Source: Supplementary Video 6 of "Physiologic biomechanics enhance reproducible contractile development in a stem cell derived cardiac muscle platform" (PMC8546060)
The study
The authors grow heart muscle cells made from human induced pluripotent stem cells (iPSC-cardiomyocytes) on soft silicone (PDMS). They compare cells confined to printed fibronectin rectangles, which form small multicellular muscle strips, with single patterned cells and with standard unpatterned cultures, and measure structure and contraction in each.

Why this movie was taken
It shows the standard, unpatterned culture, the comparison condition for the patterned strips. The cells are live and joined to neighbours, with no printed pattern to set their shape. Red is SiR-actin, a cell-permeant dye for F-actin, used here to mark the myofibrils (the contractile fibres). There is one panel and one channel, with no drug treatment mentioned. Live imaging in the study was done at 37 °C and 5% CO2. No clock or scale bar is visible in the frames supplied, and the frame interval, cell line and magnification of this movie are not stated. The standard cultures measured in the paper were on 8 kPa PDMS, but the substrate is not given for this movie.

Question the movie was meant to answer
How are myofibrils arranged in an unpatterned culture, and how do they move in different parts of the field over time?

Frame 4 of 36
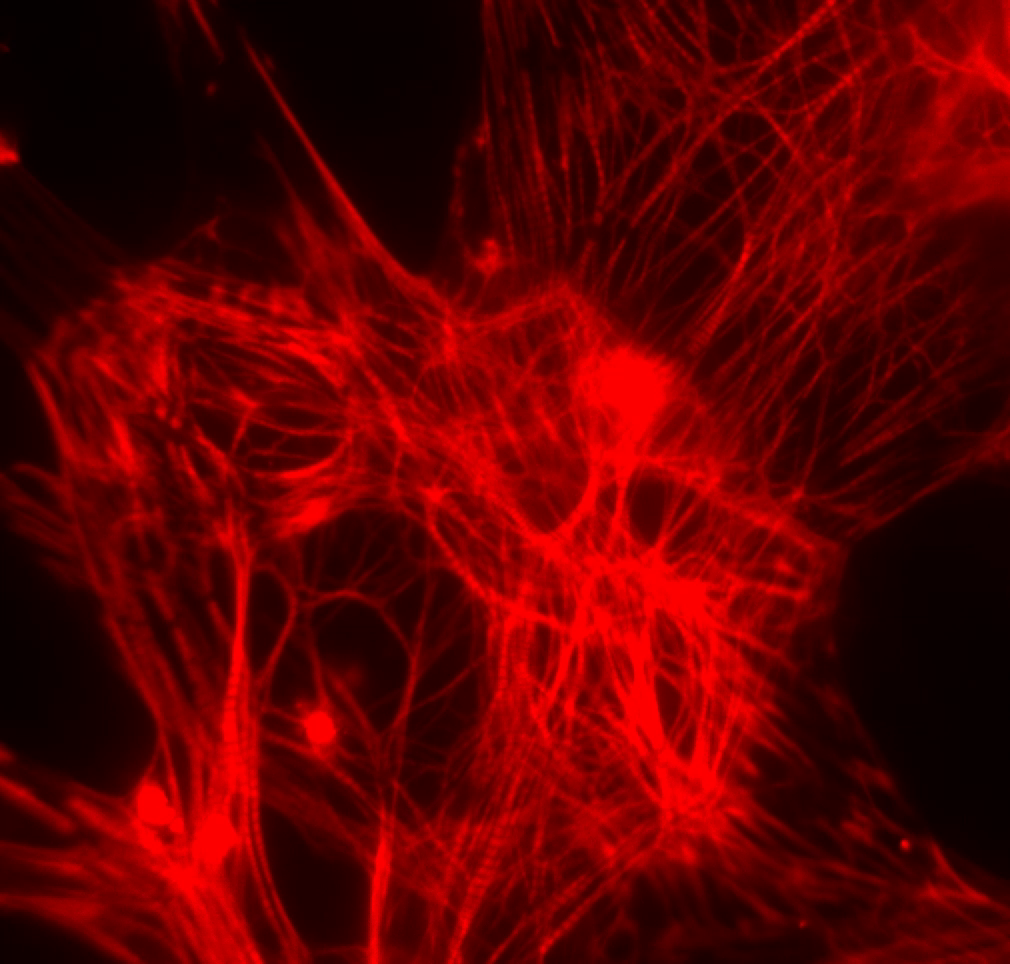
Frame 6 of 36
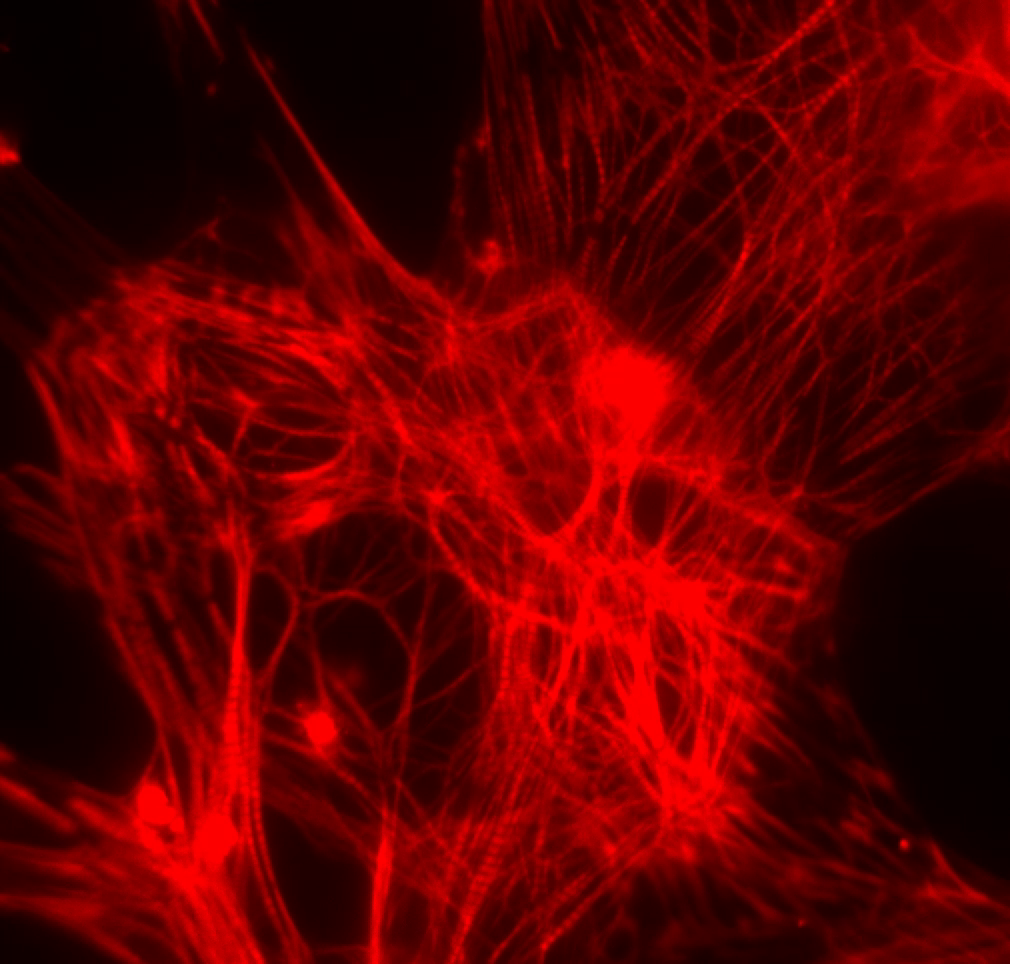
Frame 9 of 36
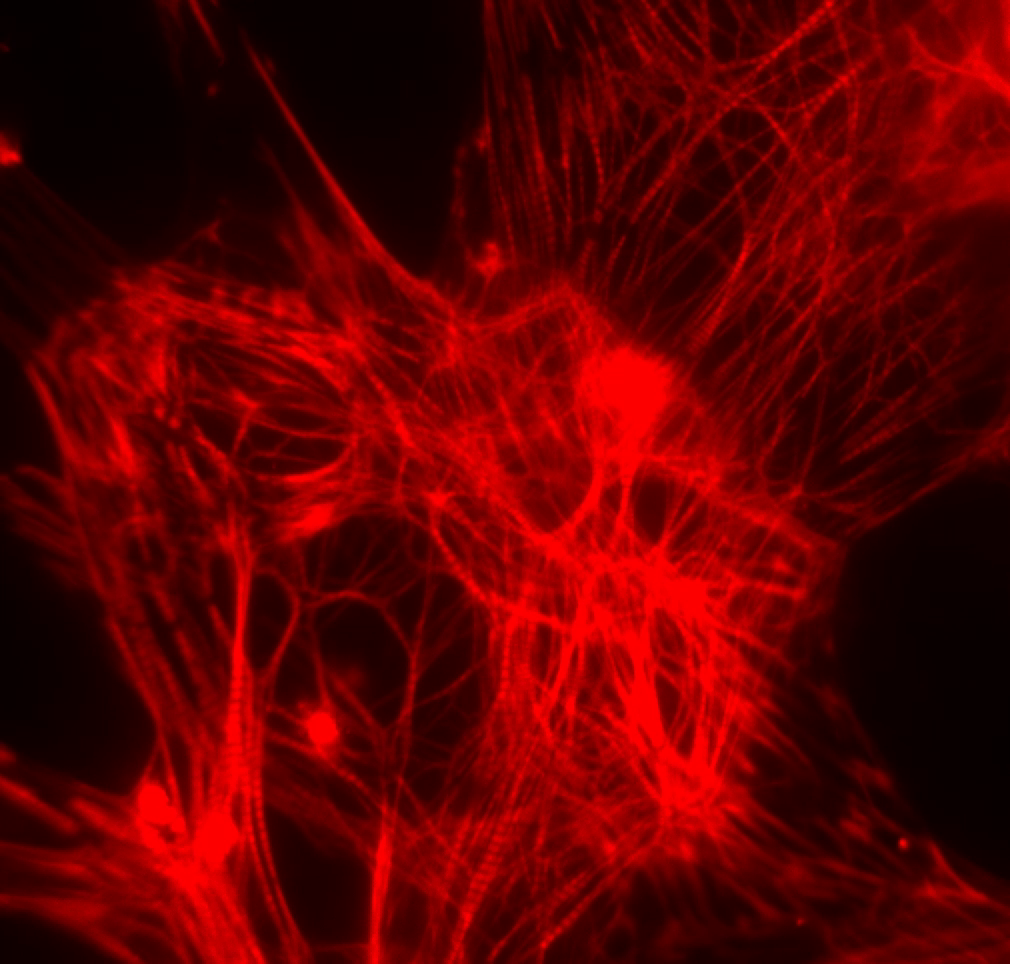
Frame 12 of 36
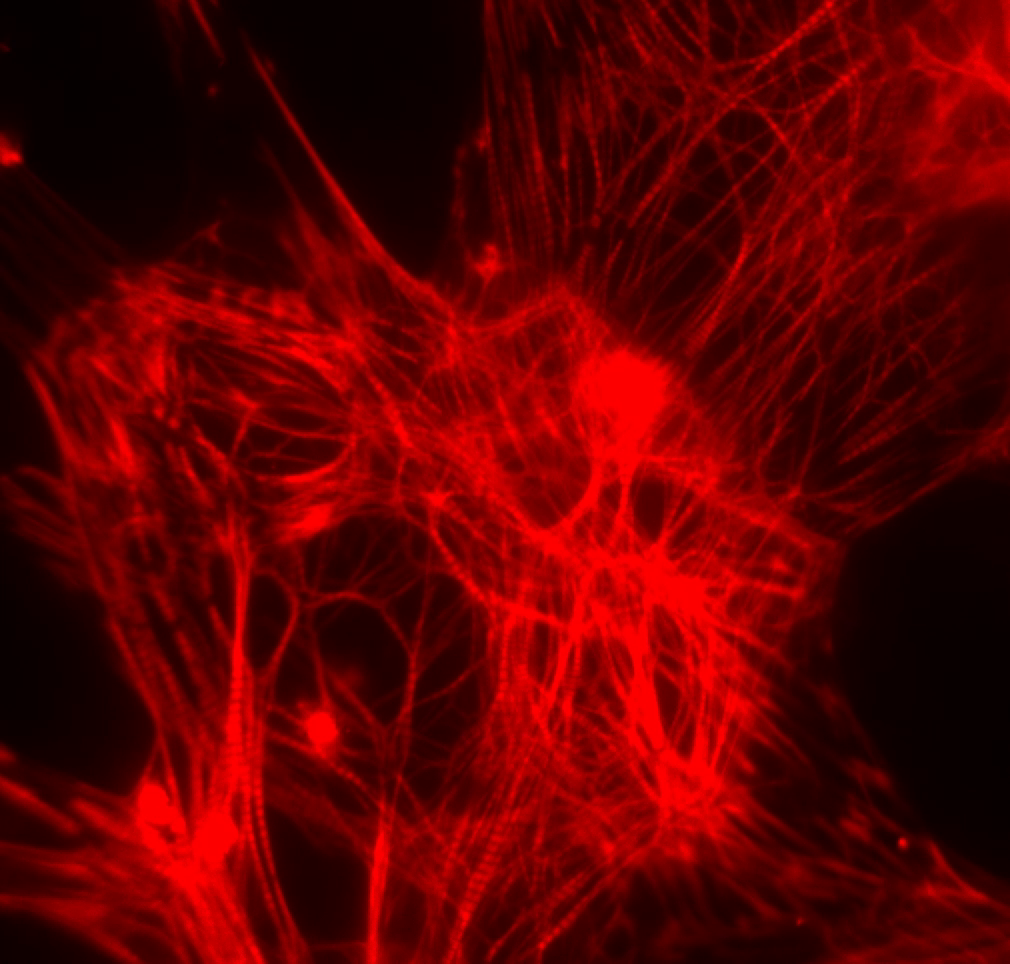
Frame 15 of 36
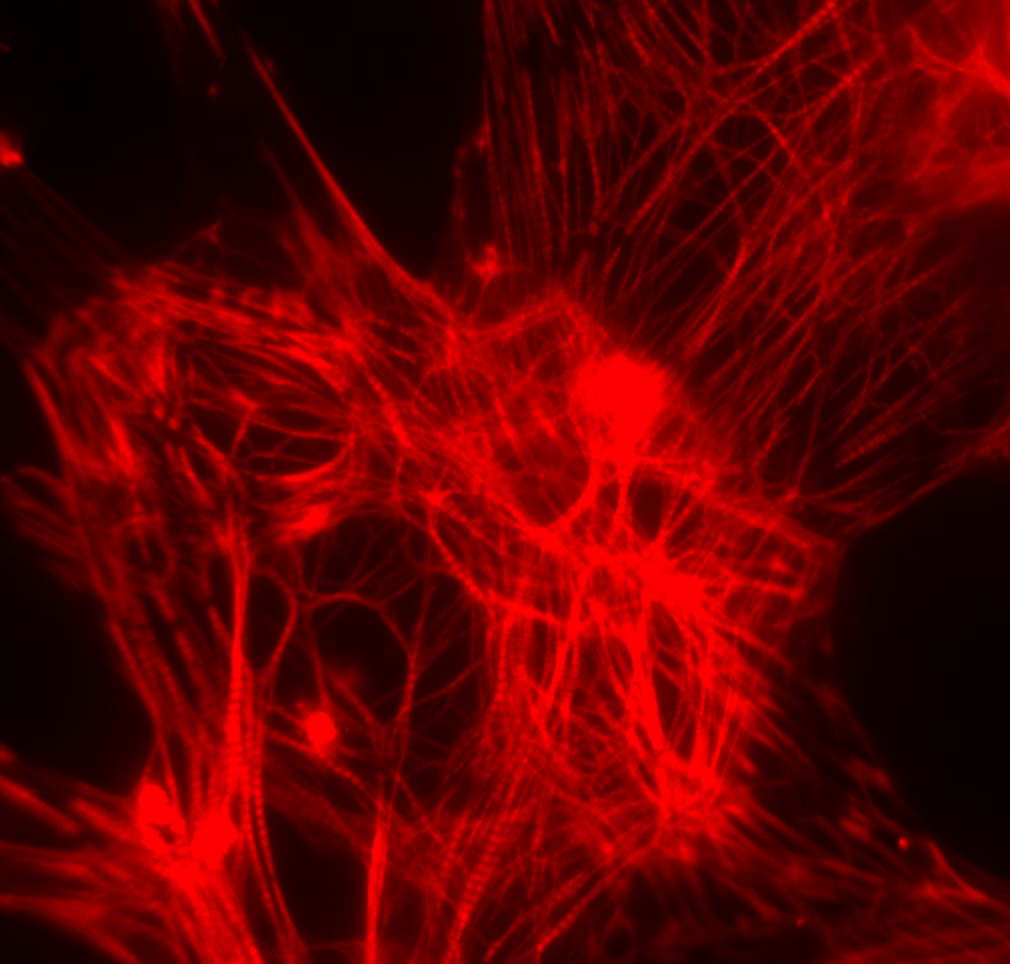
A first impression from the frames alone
The upper cluster is stretched first, then shortens well below rest while the regions that pulled it relax. Seen and measured in the notes: the span lengthens by nearly 6% by about frames 6-9, passes its rest length before frame 15 and is 6-8% shorter than rest near frame 20. Quasi-static elastic recoil would stop at rest length, so active shortening is the better reading (inference). Explanations include late activation, slower or prolonged force development, or early activation masked by stronger neighbours. A more speculative option is delayed force after stretch, since stretch activation is known in cardiac muscle. The background predicts disorder, but not a complete role reversal within one beat.

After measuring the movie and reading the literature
Stretched heart-cell patch later shortens and stretches neighbours
In the single beat filmed of one unpatterned sheet of lab-grown heart muscle cells, a central patch is first pulled longer by neighbours on two sides, then shortens well below its resting length, most likely by its own force, while those neighbours go beyond their resting lengths.

What cannot be tested comes first. This movie holds one beat of one unpatterned sheet, with no calcium or voltage signal, so cause and repeatability are open; and the sarcomere test rests on one fibre.

What is seen is a change of roles. Regions below and to the upper right of a central patch shorten together by about 5-6% near frame 7, and the patch between them is drawn out: the span from actin band to hanging strand is 5.9% longer than rest at frame 6. It passes rest between frames 13 and 15 and reaches 6.8% below rest at frame 20. By then the former pullers are 2-3% longer than rest. Of 132 blocks in the patch, 64% do both phases; 14% already shorten at frame 5. The first reader's numbers are reproduced. Two trackers and two reference frames agree and sharpness is steady, so artefact is unlikely.

That the late shortening is active is inferred. Recoil would stop at rest, stretched neighbours are not pushing, and the patch shrinks along both axes. The reader's own refutation test was whether banded fibres inside shorten. The one usable fibre does, by 5% at frame 9 with good signal and about 11% at frame 18 with weak signal. But it is out of phase: short while the patch is still long, and 10% over-long at frame 23 while the patch is still short. The patch is therefore a mixture, and I call the interpretation partly supported.

One refinement to 'pulled first, contracts later': the patch starts to recover between frames 5 and 8 while its pullers still shorten slightly. This favours slow or initially overpowered force over a long activation delay, but late activation and stretch activation are not excluded.

Neither of two patterned strips shows the sequence. Late or mid-beat stretch of a weak segment does occur there (+2.9% in Video 4, +3.5% in Video 3), but not stretch followed by shortening far below rest. Strips differ in shape as well as order, so they are a contrast, not a strict control.

The source paper reports stretch from stronger neighbours and plots negative shortening; in the text, figures and supplements I read it gives no time sequence. The nearest work, a monolayer study with a model, already describes early winners later stretched as adjacent forces overtake them. What is left as new is a regional strain record of one full reversal. It is a real, well-measured case of a known kind.

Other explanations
1. Passive recoil or overshoot (about 5%): can explain part of the return in frames 8-13, not 6-8% below rest with neighbours stretched. 

2. Outside fibres push or rotate landmarks (about 5%): neighbours are longer than rest, shortening is biaxial and covers 87% of blocks. The single banded fibre shortens, but out of phase and with weak mid-beat signal, so this is not fully closed. 

3. Focus, drift, tracking or out-of-plane thickening (about 5%): two trackers and two reference frames agree, sharpness is stable; a single plane cannot measure thickening. 

4. Late electrical activation as main cause (about 30%): open without calcium or voltage; force rising by frames 6-8 and synchronous early regions on both sides weigh against a long delay. 

5. Stretch activation as an important contributor (about 10%): untested. The one internal fibre shortened after only about 1% pitch stretch at frame 3, weakly against a need for large stretch.

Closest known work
Nearest: PMC9299844 (opened). hiPSC-CM monolayers on rigid glass or plastic show multiphasic, delayed contraction despite uniform action potentials; its model has strong cells shortening and weak ones stretching, then the first stretched as adjacent forces become greater. Same: role reversal within one beat and its cause. Left as new here: regional fibre strain showing a stretched patch ending 6-8% below rest with both flanking pullers stretched beyond rest, in one beat. It also found the behaviour absent on 22 kPa gel; the standard cultures here were on 8 kPa PDMS, but this movie's substrate is not stated.

PMC13574337 (opened): single sarcomeres in patterned hiPSC-CMs compete and over-extend late. Same: tug-of-war and late overextension as in the banded fibre. Differs: sarcomere scale; myofibril averages never exceeded rest.

PMC8393947 (opened): early systolic lengthening and post-systolic shortening in heart wall, ascribed to imbalance between segments, active versus passive origin debated. Differs: whole organ.

PMC10716988 (not opened, abstract in search only): early shortening then rebound stretch in early-activated wall, the counterpart of the pullers.

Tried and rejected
Whole-field sarcomere pitch (40 fibres): traces are noisy and banding is lost mid-beat in many; fibres near each other just right of the patch disagree in sign, e.g. (700,340) +7% but (718,322) -5% at frame 5. The internal fibre could not be followed in frames 11-20 by that method and read +3% at frame 3 and -1 to +1% at frames 5-6. A lower-cluster fibre near (526,688) gave -6 to -8% then +13%, in line with its region. First pitch run had too wide a period range and locked onto its limit; narrower runs are used, with SNR 2-5 in most of frames 10-21. Random lines rarely give smooth traces at all (2%), so the null shows only that the smooth trend is not generic. Bottom-left fibre pitch moved opposite to its tracked length: discarded. Template tracking of the banded fibre's ends gave +2.7% at frames 5-7, against the pitch trend, but closed 5% off: discarded. One test run returned no output and was repeated. A plane activation wave fits poorly. Frame time and pixel size are unknown, so no velocities are given.

